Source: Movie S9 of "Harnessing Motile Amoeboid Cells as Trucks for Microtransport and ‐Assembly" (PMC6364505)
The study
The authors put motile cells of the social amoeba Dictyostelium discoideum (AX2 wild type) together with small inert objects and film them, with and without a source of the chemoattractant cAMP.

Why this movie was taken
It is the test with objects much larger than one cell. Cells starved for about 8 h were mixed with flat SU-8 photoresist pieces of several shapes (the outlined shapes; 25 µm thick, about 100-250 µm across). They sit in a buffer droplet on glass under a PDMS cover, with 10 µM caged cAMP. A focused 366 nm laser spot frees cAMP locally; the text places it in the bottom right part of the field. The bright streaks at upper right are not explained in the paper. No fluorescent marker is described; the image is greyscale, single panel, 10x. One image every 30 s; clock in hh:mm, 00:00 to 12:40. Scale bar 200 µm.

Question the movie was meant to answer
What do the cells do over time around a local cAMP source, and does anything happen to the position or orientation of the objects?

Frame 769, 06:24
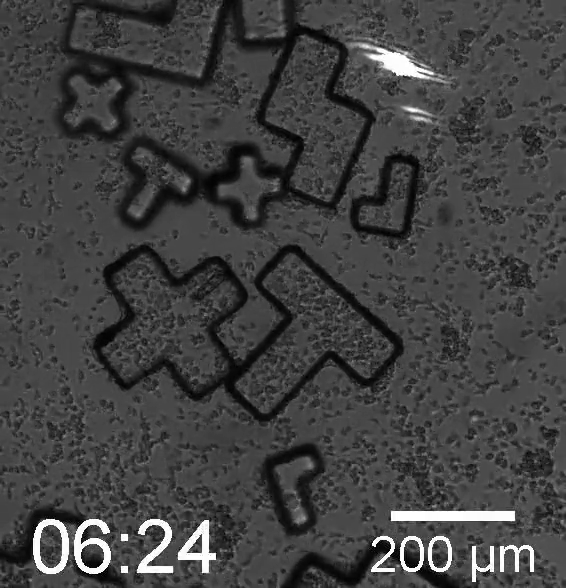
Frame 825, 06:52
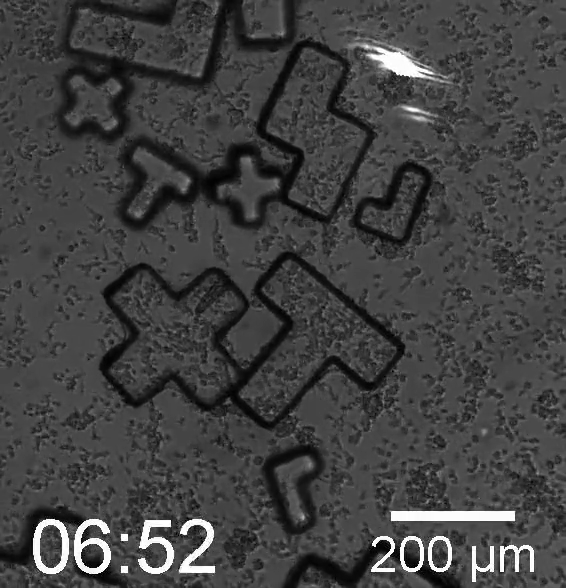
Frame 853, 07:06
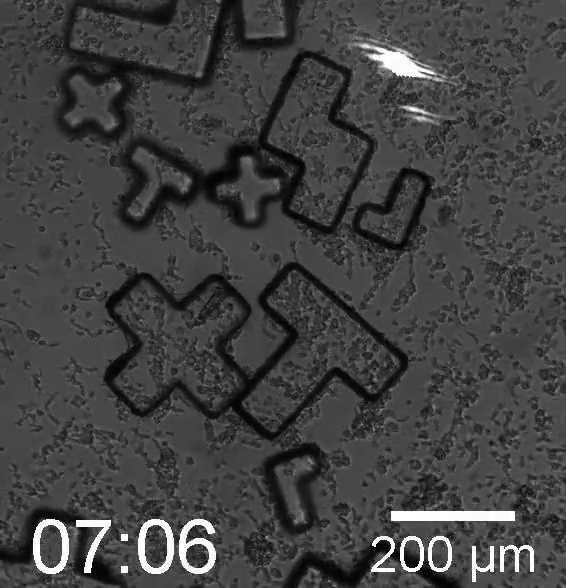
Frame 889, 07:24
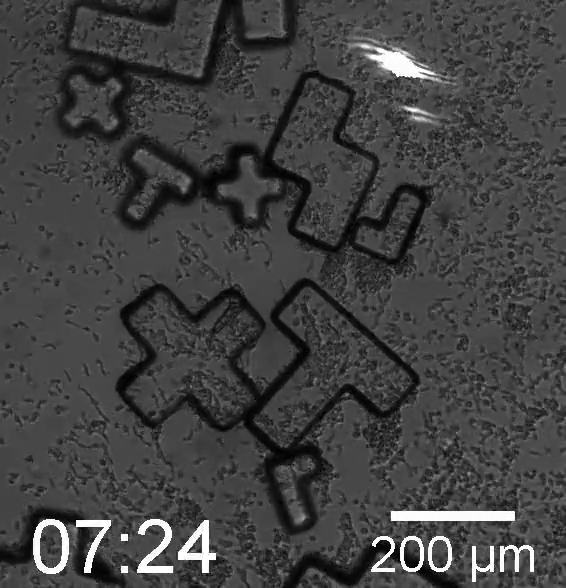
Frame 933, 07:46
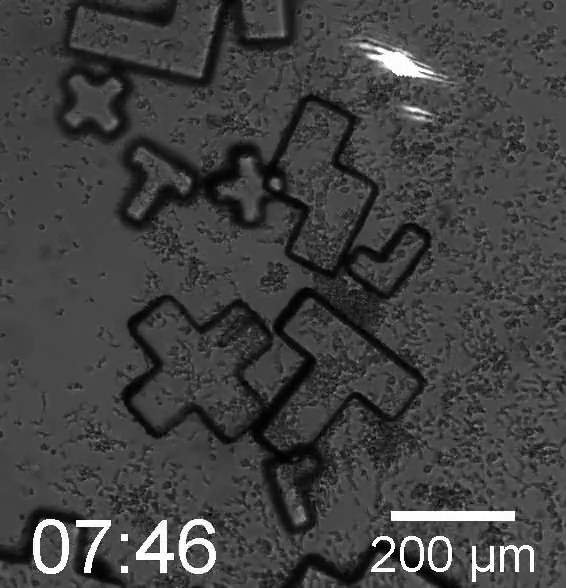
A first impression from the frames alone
Plates take a common heading before the free cells show streams, so cargo may report a weak directional bias early. Seen: until about 06:00 the mobile plates mainly rock and reverse. From about 06:07 the three large plates begin to travel the same general way. Elongated cells become obvious at about 06:37-07:06 and true streams only at 07:57-08:01, nearly two hours after the shared heading starts. Established: starved cells gain polarity and relay competence as they develop. Inference: a plate sums the pulls of many cells, so a bias too small to see in any one cell could appear first in the plate path. The change from jitter and turning to persistent translation would then mark the onset of collective polarity. Slow flow or a slope acting on freed plates is the main alternative.

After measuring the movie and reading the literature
Plates and free amoebae turn together before streams
In one movie, three of four tracked plastic plates carried by starving amoebae start travelling the same way about an hour before streams can be seen, but the loose cells around them are already drifting that way, so the plates follow the crowd and give no demonstrated earlier warning.

What could not be tested comes first: this movie has no laser-off run, cell-free plates or flow beads, so the cause of the drift is inferred.

The first reader saw floating plates stop rocking and set off together at about 06:07, well before streams, and proposed that cargo reveals a directional bias before the cells do.

The first half holds for three of four tracked plates. Headings of cross, T and Z are unrelated from 3 to 5.5 h, then agree at 5.5-6.5 h with cosines of 0.88 to 1.00, on nearly straight paths. The small L has almost no net motion until 6.5 h and joins then. Jitter drops two- to five-fold in all four. Objects stuck to the glass do not move. Image texture shows no cell alignment until about 7 h. Cross and T are touching, so only two groups are independent.

The second half is not supported. Mean displacement of free cells, measured by ensemble correlation and checked with planted shifts, is near zero or slightly upward before 5.5 h, then downward at 0.41±0.03 µm/min at 6.0 h and 1.28 at 6.75 h. Cells more than 40 µm from any plate drift too, strongly on the left and not yet on the right. Compared with the cells around each plate, T and Z start later than their cells (probability of the plate being first 0.02 and 0.03), L is undecided, and the cross is nominally first (0.84), though its fit sits on the edge of the search range. Over the whole field the onsets are 5.5 h for cells and 5.4 h for the plate mean, not separable. After 6.5 h plate and cell velocities fluctuate together at zero lag, r=0.60; at onset itself that correlation is uninformative. In Movie S10, with a pipette, cells respond first and plates lag.

My reading is a weak bias of the whole cell field at 5.5-6 h with the plates riding on it. Slow flow in the sealed droplet is the main rival: drift is nearly parallel after 6.5 h. The uneven start and left-right convergence speak against it, but the one possible tracer failed.

One side point: after 6.5 h the drift converges below the frame rather than at the laser mark of Figure 3A, as far as I can transfer that mark.

The source paper describes streams carrying objects but gives no plate tracks or onset times. Published cell tracking places the rise of directional order at streaming. What remains is a measured synchrony in one movie, without a demonstrated lead.

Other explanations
1) Plates integrate many pulls and show the bias before the cells (first reader). For: plate-mean hinge nominally earlier (P 0.61-0.75), cross earlier than its local cells (P 0.84, at search bound), 2 sd threshold. Against: T and Z later than their local cells (P 0.02, 0.03), equal bias in distant cells, cells first in S10. About 7%.
2) Slow flow in the sealed droplet carrying cells and plates. For: near-parallel drift at 6.5-7.4 h (uniformity 0.91-0.92); plates and left and right cells slow together near 7.6 h. Against: uneven start (left strong, right about zero at 6.0 h), left-right convergence, later elongation and streams, no common plate drift in the preceding hours. Needs a passive tracer; the only candidate could not be tracked. About 11%.
3) Tilt or gravity on freed plates. Against: plates were mobile for hours without common drift and adherent cells drift too. About 2%.
4) Mechanical coupling. Touching explains part of cross-T agreement; Z touches neither.
5) Stage drift: excluded by static objects.

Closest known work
PMC6364505 (source, opened): same movie; reports collective transport; no time course of heading or pre-stream drift. PMC5396852 (opened, selected passages; nearest independent paper): tracked Dictyostelium cells whose directional correlations are near zero before aggregation and rise sharply during streaming; same disorder-to-order change, no cargo. PMC3642071 (listing only, not opened): relay and uncorrelated versus streaming migration in a linear gradient; no cargo. PMC6408547 (listing only, not opened): model of spontaneous cAMP centres. Searches for plate or carpet transport by amoebae found only the source paper in this collection. Left as new: the measured timing of plate heading and jitter against free-cell drift, in one movie.

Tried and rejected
Not runnable here: laser-off run, cell-free plates, flow beads. Single-cell linking not attempted (density, 1.5 min sampling). Aspect ratio of segmented cells too noisy; the first elongation script returned nothing. No clean 6-10 min wave period in cell drift; slower power at 22-30 min covers too few cycles. Bright spot as flow tracer hops between objects. Pixel correlation, a proxy for cell speed, changes only 0.63 to 0.66 over 5-6.5 h, so the fall in plate jitter has no tested cause. S10 plate tracker fails for one L near 3.5 h; only early values used. My earlier statement that L joins at 6.0-6.5 h was wrong: its net move then is 1 µm.

